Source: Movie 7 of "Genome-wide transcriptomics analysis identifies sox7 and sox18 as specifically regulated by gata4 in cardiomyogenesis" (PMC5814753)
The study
The authors use Xenopus laevis animal cap explants, a pluripotent stem-cell-like tissue that can be driven towards heart muscle by a low dose of Activin mRNA, and combine this with gene knockdown to ask what individual cardiogenic GATA factors, and the transcription factors sox7 and sox18, do in heart muscle differentiation.

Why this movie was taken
It is one of a set of movies comparing uninjected, Activin-only, Activin plus control morpholino, and Activin plus sox7 and/or sox18 morpholino explants. Here the embryos received activin βB mRNA at the one-cell stage together with both sox7 and sox18 morpholinos (knockdown of both genes). Explants were cultured until control embryos reached stage 45. Nearly thirty live explants lie together in a single field on a dark background, seen in ordinary colour light; no fluorescent marker is described for this movie. No clock, frame interval or scale bar is given.

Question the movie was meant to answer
Do explants with both genes knocked down show any rhythmic movement, which ones and how strongly, and what shapes do they have?

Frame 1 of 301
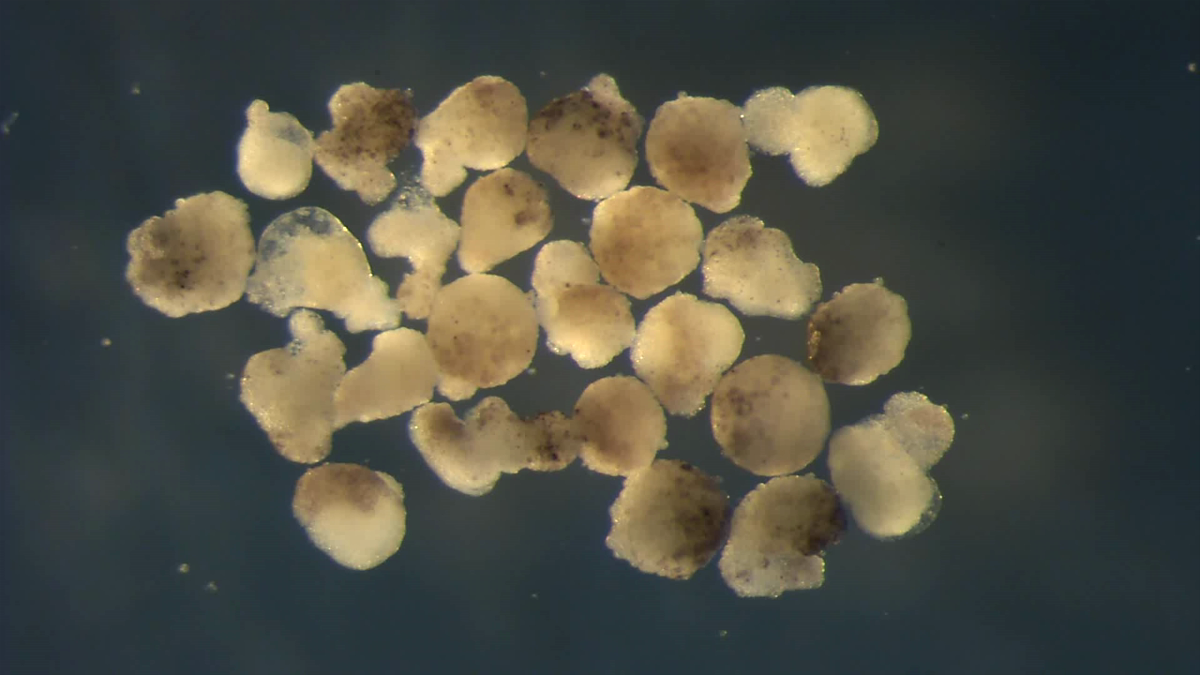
These explants are animal caps, pluripotent ectoderm cut from Xenopus blastulae, which left alone would become atypical epidermis. Activin βB signals through Smad2/3 and, in a dose-dependent way, redirects the cells to mesendoderm; at low dose some go on to form heart muscle. In other work, cardiomyocytes in such explants assemble sarcomeres, couple electrically and beat spontaneously as a local, rhythmic twitch. Here the morpholinos reduce both Sox7 and Sox18, so the movie asks whether that programme can still reach working contraction.

The tissue has survived to the stage 45 equivalent, and its cells have organised differently from one explant to the next. Several explants stay compact and nearly spherical, while others have grown lobes, necks or blunt outgrowths, suggesting that some mesoderm-like morphogenesis took place. A few carry thin-walled translucent vesicles, probably fluid held beneath epithelium, beside dense tissue whose opacity probably comes largely from remaining yolk. Brown areas are melanin, probably inherited from the egg cortex, though the darkest spots could include melanophores.

Shape alone cannot identify heart muscle, and one still frame cannot show beating. Later frames must separate a repeated local contraction from whole-explant drifting or rotation, which epidermal cilia could drive.

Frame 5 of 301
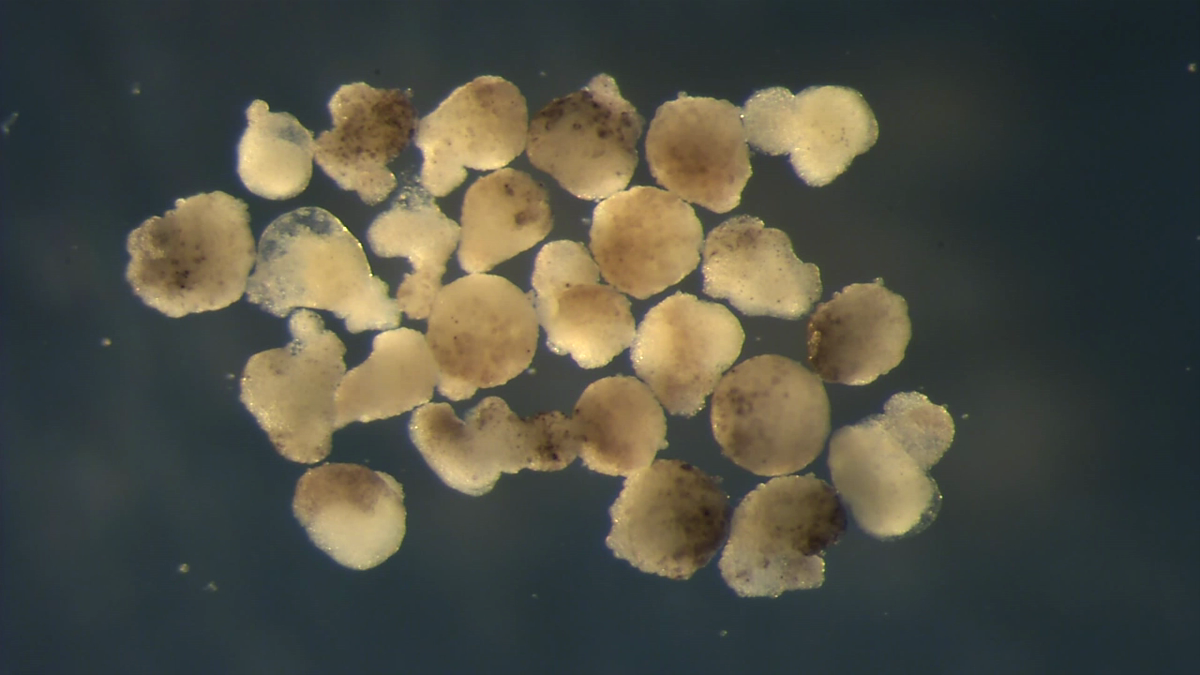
No explant contracts visibly over these first few frames: the lobes, necks and thin-walled vesicles keep their outlines, and the pigment patches keep their spacing within each tissue. This does not yet show that losing Sox7 and Sox18 has blocked beating. The frame interval is not given, and if the movie runs near video rate, this stretch lasts only a fraction of a second. Cardiac muscle relaxes between action potentials, so even a competent explant could stay still that long, and a weak patch buried in opaque, yolky tissue might barely move the surface.

The explants also neither drift nor rotate, so any cilia on their epidermis are not moving them detectably here. That steadiness gives a good baseline: a later beat should appear as a local inward pull that relaxes and recurs, while neighbouring explants stay put.

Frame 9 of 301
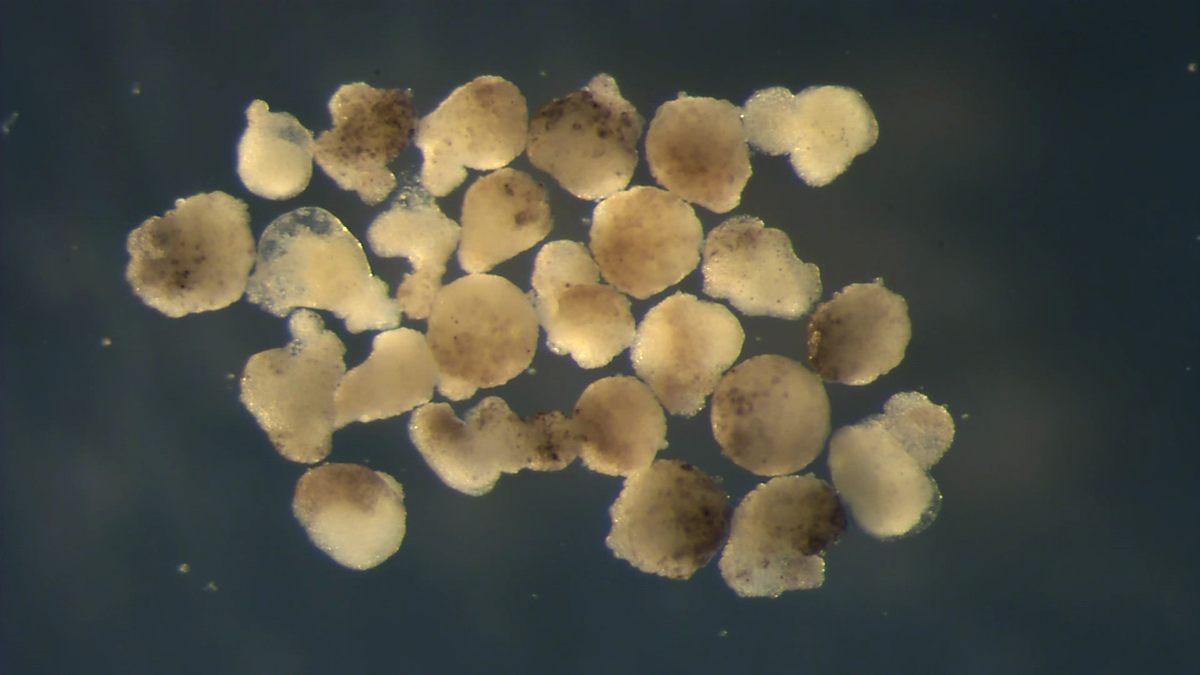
The explants remain mechanically quiet: none shortens, dimples or rebounds, even where a thin, fluid-filled wall adjoins dense tissue. That translucent wall should be one of the more sensitive places to look, since a contracting patch beneath or beside it would probably tug on it or push fluid against it, yet its curve and the speckled cells along it hold still. The pigmented explant next to it also keeps its dark spots evenly spaced, so its surface is not being stretched or compressed detectably.

This extends the quiet baseline by only a few frames. It fits explants that lack working heart muscle after Sox7 and Sox18 knockdown, but equally fits a pause between slow beats or contraction too weak or deep to reach the surface.

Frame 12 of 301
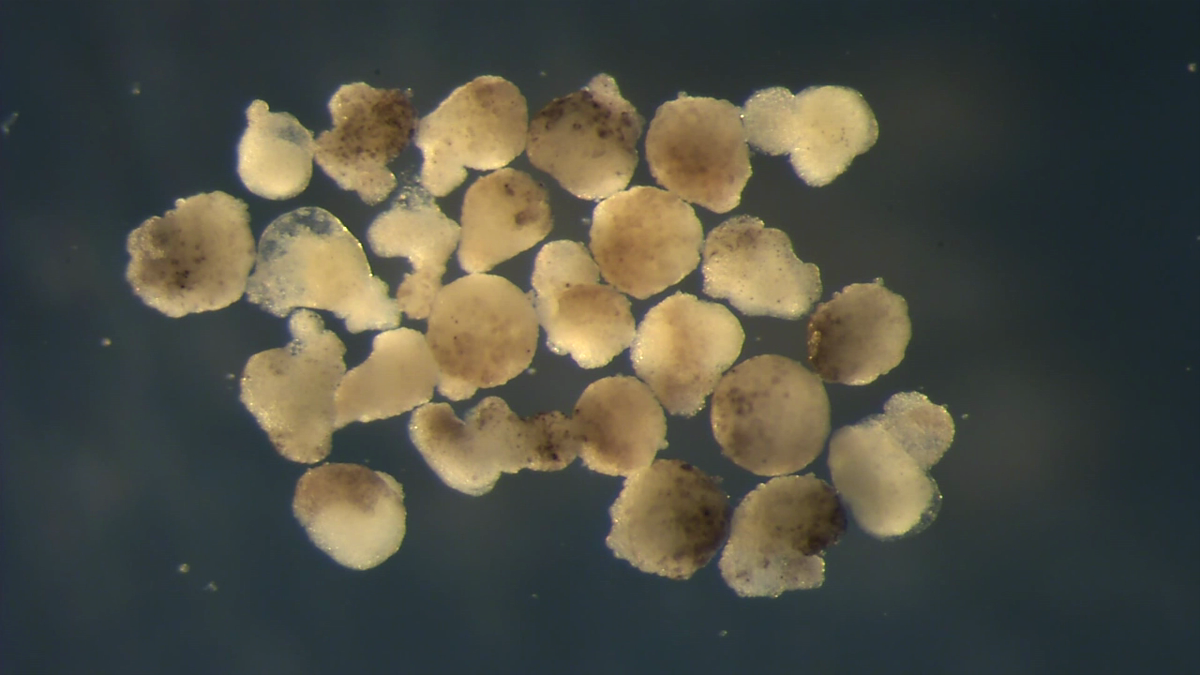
The explants stay at rest, with no contraction visible in any of them. The lobed explant beside the thin-walled vesicle is informative because a narrow waist joins its small knob to the main body. A contracting patch in either part would probably bend or pinch that waist, yet the knob keeps its angle and the cluster of small clear bodies at its base, perhaps vacuoles or swollen cells, keeps its spacing. Below it, the explant with a pigmented half and a pale half also holds the border between the two in place, so neither half is pulling detectably on the other.

Flexible necks and thin walls are therefore as quiet as the compact, yolky spheres, which makes stiffness alone a less likely reason for the stillness. Three more frames still cannot separate absent heart muscle from a pause between beats.

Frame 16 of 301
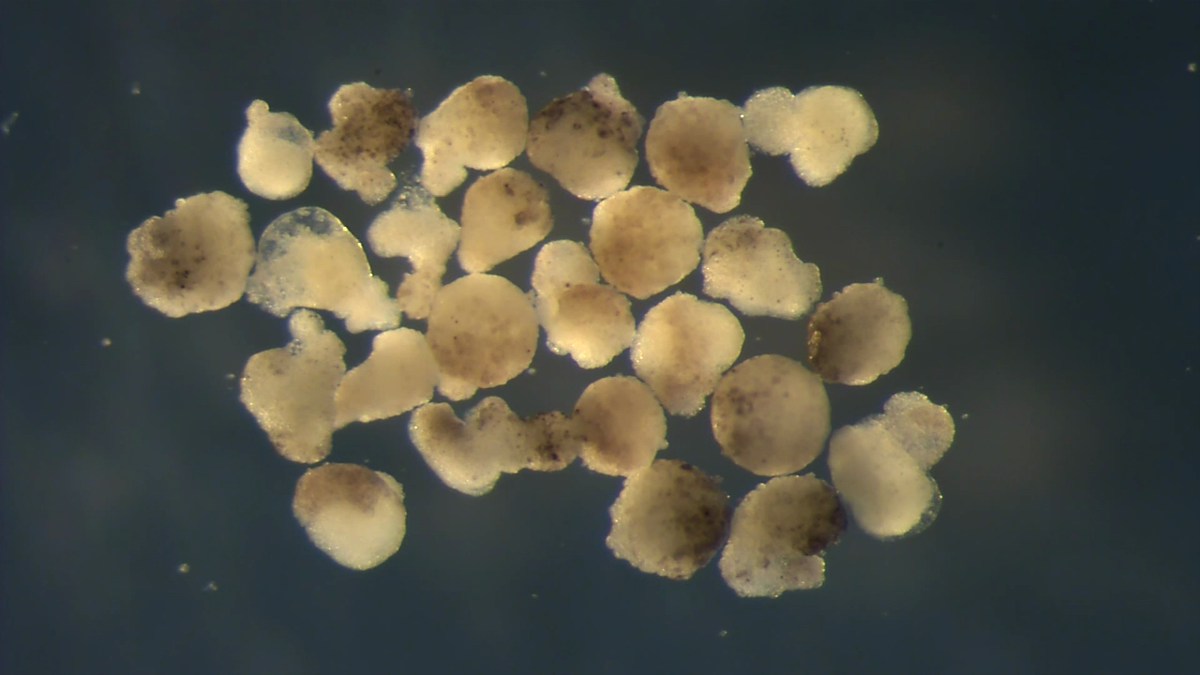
The explants remain at rest, and no tissue shortens, bends or rebounds: the knobbed explant keeps its waist open, and its pigmented and pale neighbour keeps a steady outline. The quiet stretch is now slightly longer, but without a frame interval it still cannot separate missing heart muscle from a pause between beats.

The surrounding fluid adds a small clue. In other work, multiciliated cells of Xenopus epidermis drive a brisk flow over the skin, and animal caps that form epidermis can make these cells too. Here, small loose particles beside the knobbed explant and farther out in the medium hold their places, so no ciliary current is carrying them detectably. The cilia may be sparse or the flow weak, but the particles could also simply be stuck to the dish, so their stillness does not show that the epidermis lacks cilia.

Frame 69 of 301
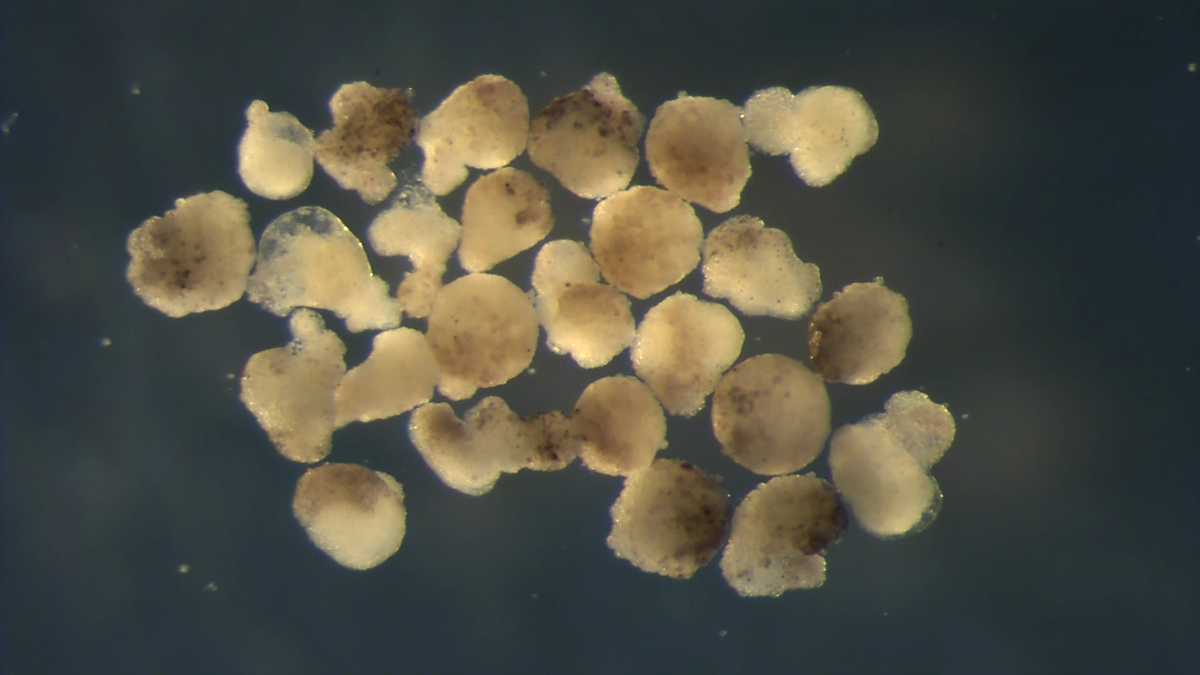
One explant now makes a faint pulse: the elongated, notched explant, whose pigmented end abuts a small brown sphere, draws in at its free end while its lower flank bulges by about a quarter of a pixel, only some 0.2% of its length. The pulse peaks near frame 40 and relaxes within about ten frames. The flank sat in the same displaced position around frame 5, so this is probably a second beat about 35 frames later. A local displacement that rebounds while its neighbours stay put fits a small contractile patch, perhaps weak heart muscle buried in yolky tissue.

No other explant shows a convincing beat. The teardrop-shaped explant keeps its two pigment patches the same distance apart, the vesicle wall keeps its curve, and the narrow neck of the pale explant between them does not bend. If the movie runs near video rate, the stretch covers a couple of seconds, long enough for many beating explants to contract at least once. Strong heart muscle is therefore probably scarce under this double knockdown, although one pulse does not prove a rhythm or identify the muscle.

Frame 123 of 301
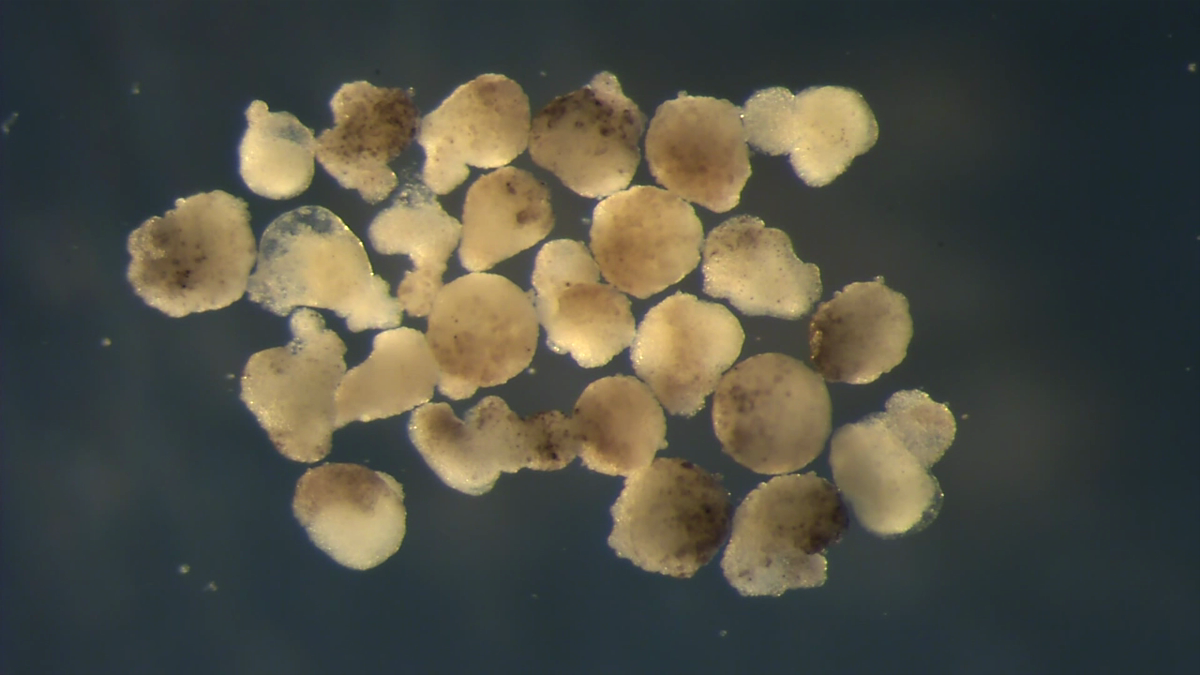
The notched, elongated explant contracts twice more. Its flank repeats the faint bulge near frame 79, about 39 frames after the previous one, and from about frame 99 to 119 a small translucent pocket beside its notch twitches more strongly: highlights sharpen along the pocket's inner rim, its wall darkens, the flank moves the opposite way, and everything then returns. The pulses come at roughly even intervals and rebound locally, which fits spontaneous muscle activity, probably cardiac. The different form of the stronger twitch could mean a second contractile patch, or activation spreading through the tissue by another route.

The other explants show no comparable beat. The waisted pale explant keeps its stalk straight, the thin-walled vesicle keeps its curve, and the small knobbed explant with a clear pocket holds its outline.

In other work, knockdown of Sox7 or Sox18 impaired heart formation in Xenopus embryos. A single feebly beating explant is consistent with a severe but incomplete loss, in which few cells reach coupled contraction. Morpholinos lower protein rather than delete the gene, so leftover Sox7 or Sox18 could account for the remnant, though that is a guess.

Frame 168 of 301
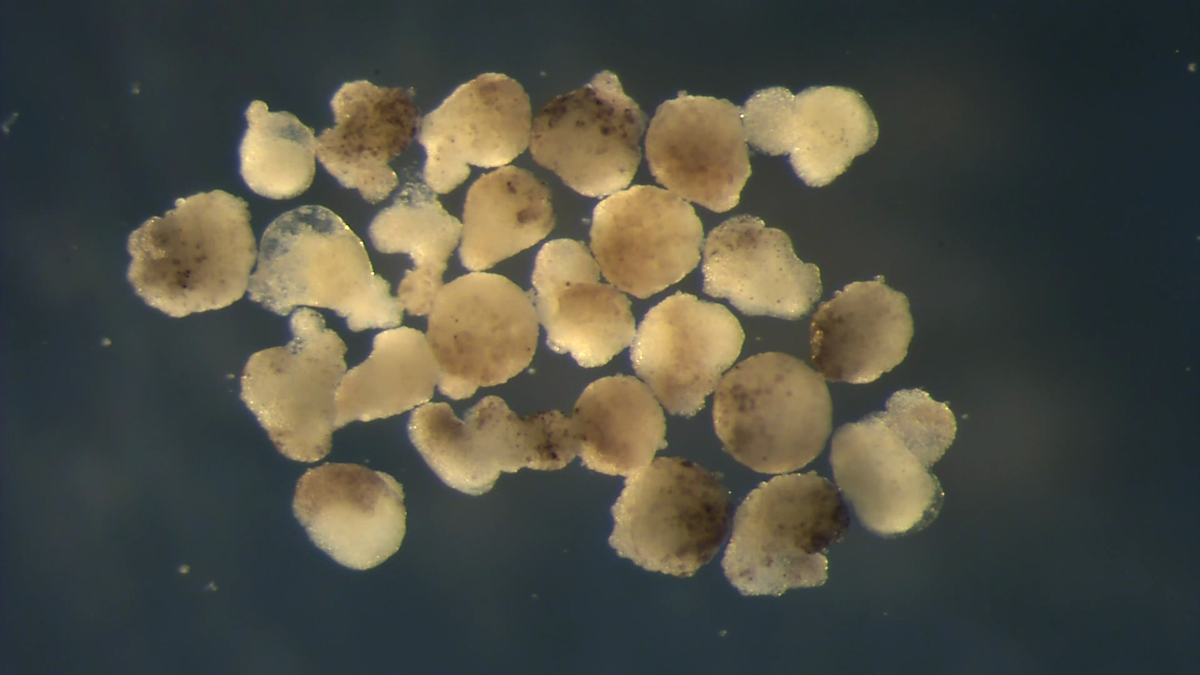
The notched, elongated explant keeps its faint rhythm past the middle of the movie: its flank bulges and recovers again around frame 152, about 40 frames after the pocket twitch. It has thus moved at intervals of roughly 35 to 40 frames since the start, as tissue with its own pacemaker would, though the displacement is still only a fraction of a pixel. The large knobbed explant may also contract, much more slowly, since its outline shifts by a few tenths of a pixel soon after frame 128 and eases back over about 40 frames. That reading is tentative.

Many other explants are creeping slowly without deforming. The pale stalked explant has moved about 3 pixels since the start and has slid slightly against its teardrop-shaped neighbour, while the lone half-pigmented explant has stayed in place, so this is not a shift of the dish. A weak current or settling could carry the looser tissues.

The number of explants matters as much as the length of the record. Unconnected beating tissues should beat out of step, so a pause shared by all the others is unlikely. Strong contractile tissue is more probably scarce under this double knockdown, though control explants are needed to attribute that to Sox7 and Sox18.

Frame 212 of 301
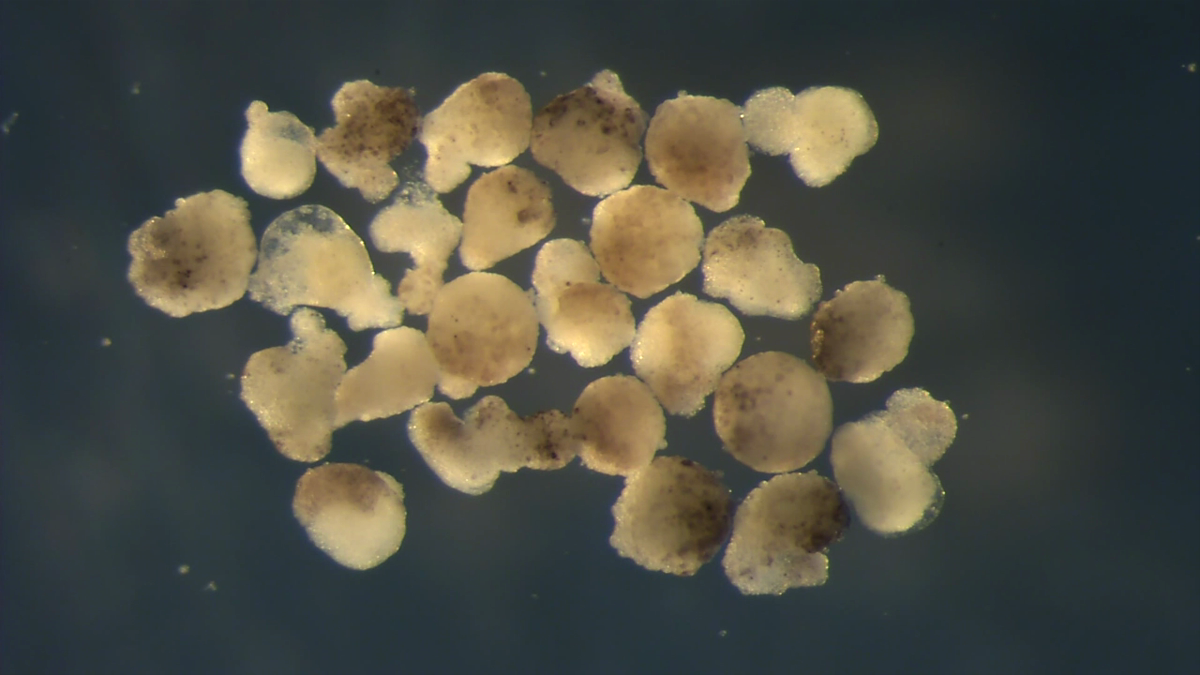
The notched, elongated explant pulses again near frame 190, about 38 frames after its last beat, and its flank returns to rest. The steadiness of the interval argues for a pacemaker within the tissue. The pulse has not grown larger, so probably only a small or weakly coupled group of cells is contracting.

No other tissue clearly pulls inward and releases. The thin-walled vesicle stays inflated, with the same curve and the same dense tissue beside it, although it creeps slowly along with many of its neighbours. Its epithelium is therefore probably still sealed and holding fluid, which argues against general tissue breakdown as the reason for the weak movement, although stable shape does not prove that the cells are healthy.

Activin can also induce skeletal muscle in animal caps, which usually waits for nerve input and could be present here and quiet. A spontaneous, regular pulse is more typical of heart muscle, but without a cardiac marker the beating patch cannot be identified for certain. The lobes and necks elsewhere show that some morphogenesis proceeded without visible beating.

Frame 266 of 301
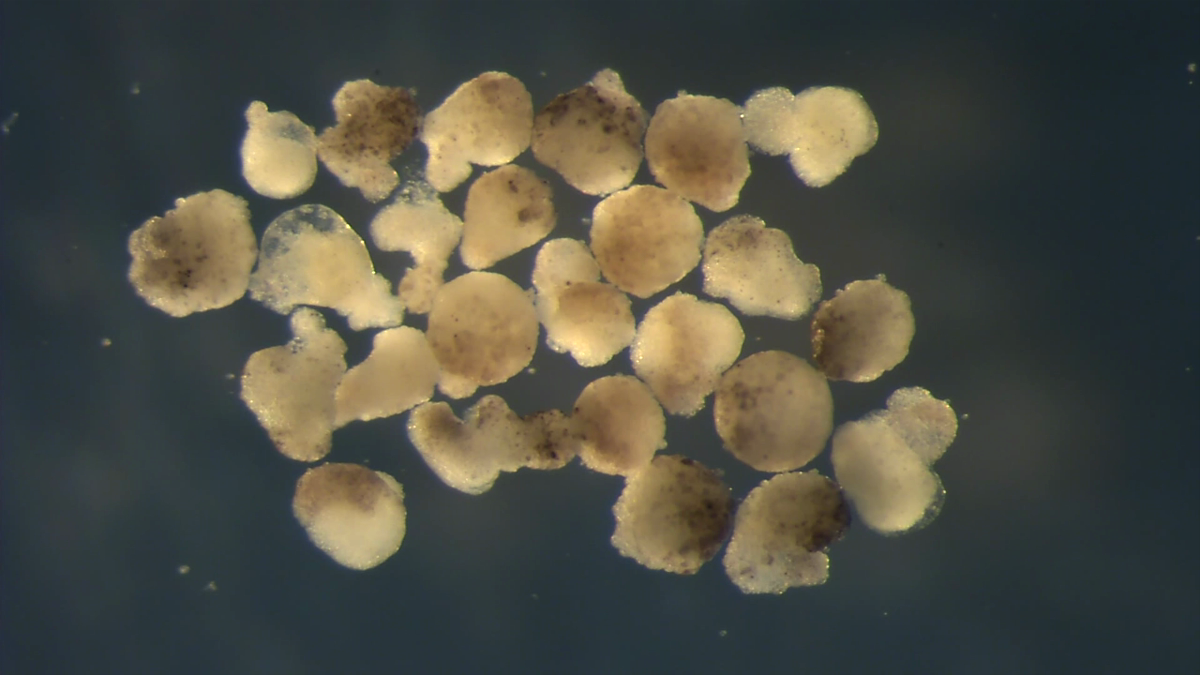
The notched, elongated explant beats on late in the movie. Its flank bulges near frame 227, on schedule, and from about frame 250 the pocket beside its notch repeats the stronger twitch seen about 150 frames earlier, with the same rim highlights and the same darkening wall. The pocket twitch falls where every fourth pulse is due, so part of the tissue may respond only to some beats, as happens when conduction between patches is poor. That is a guess from two pocket twitches. The large knobbed explant again shifts its outline slowly from about frame 250, which keeps a second, weaker contraction possible.

Most explants show no pull and release. Many keep creeping without deforming, now up to 7 pixels from where they began, while the lone half-pigmented explant and most particles stay put, so the tissues are moving over the dish, perhaps in a weak current.

In earlier Xenopus work, Sox7 and Sox18 could substitute for each other, and reducing both impaired heart formation more strongly than reducing either. That work suggested they act indirectly, through the Nodal ligand Xnr2, to induce tissues whose interaction starts cardiogenesis. A gap in that signalling could leave most explants alive and shaped but without cardiac commitment; a later failure of sarcomeres or excitation would look the same.

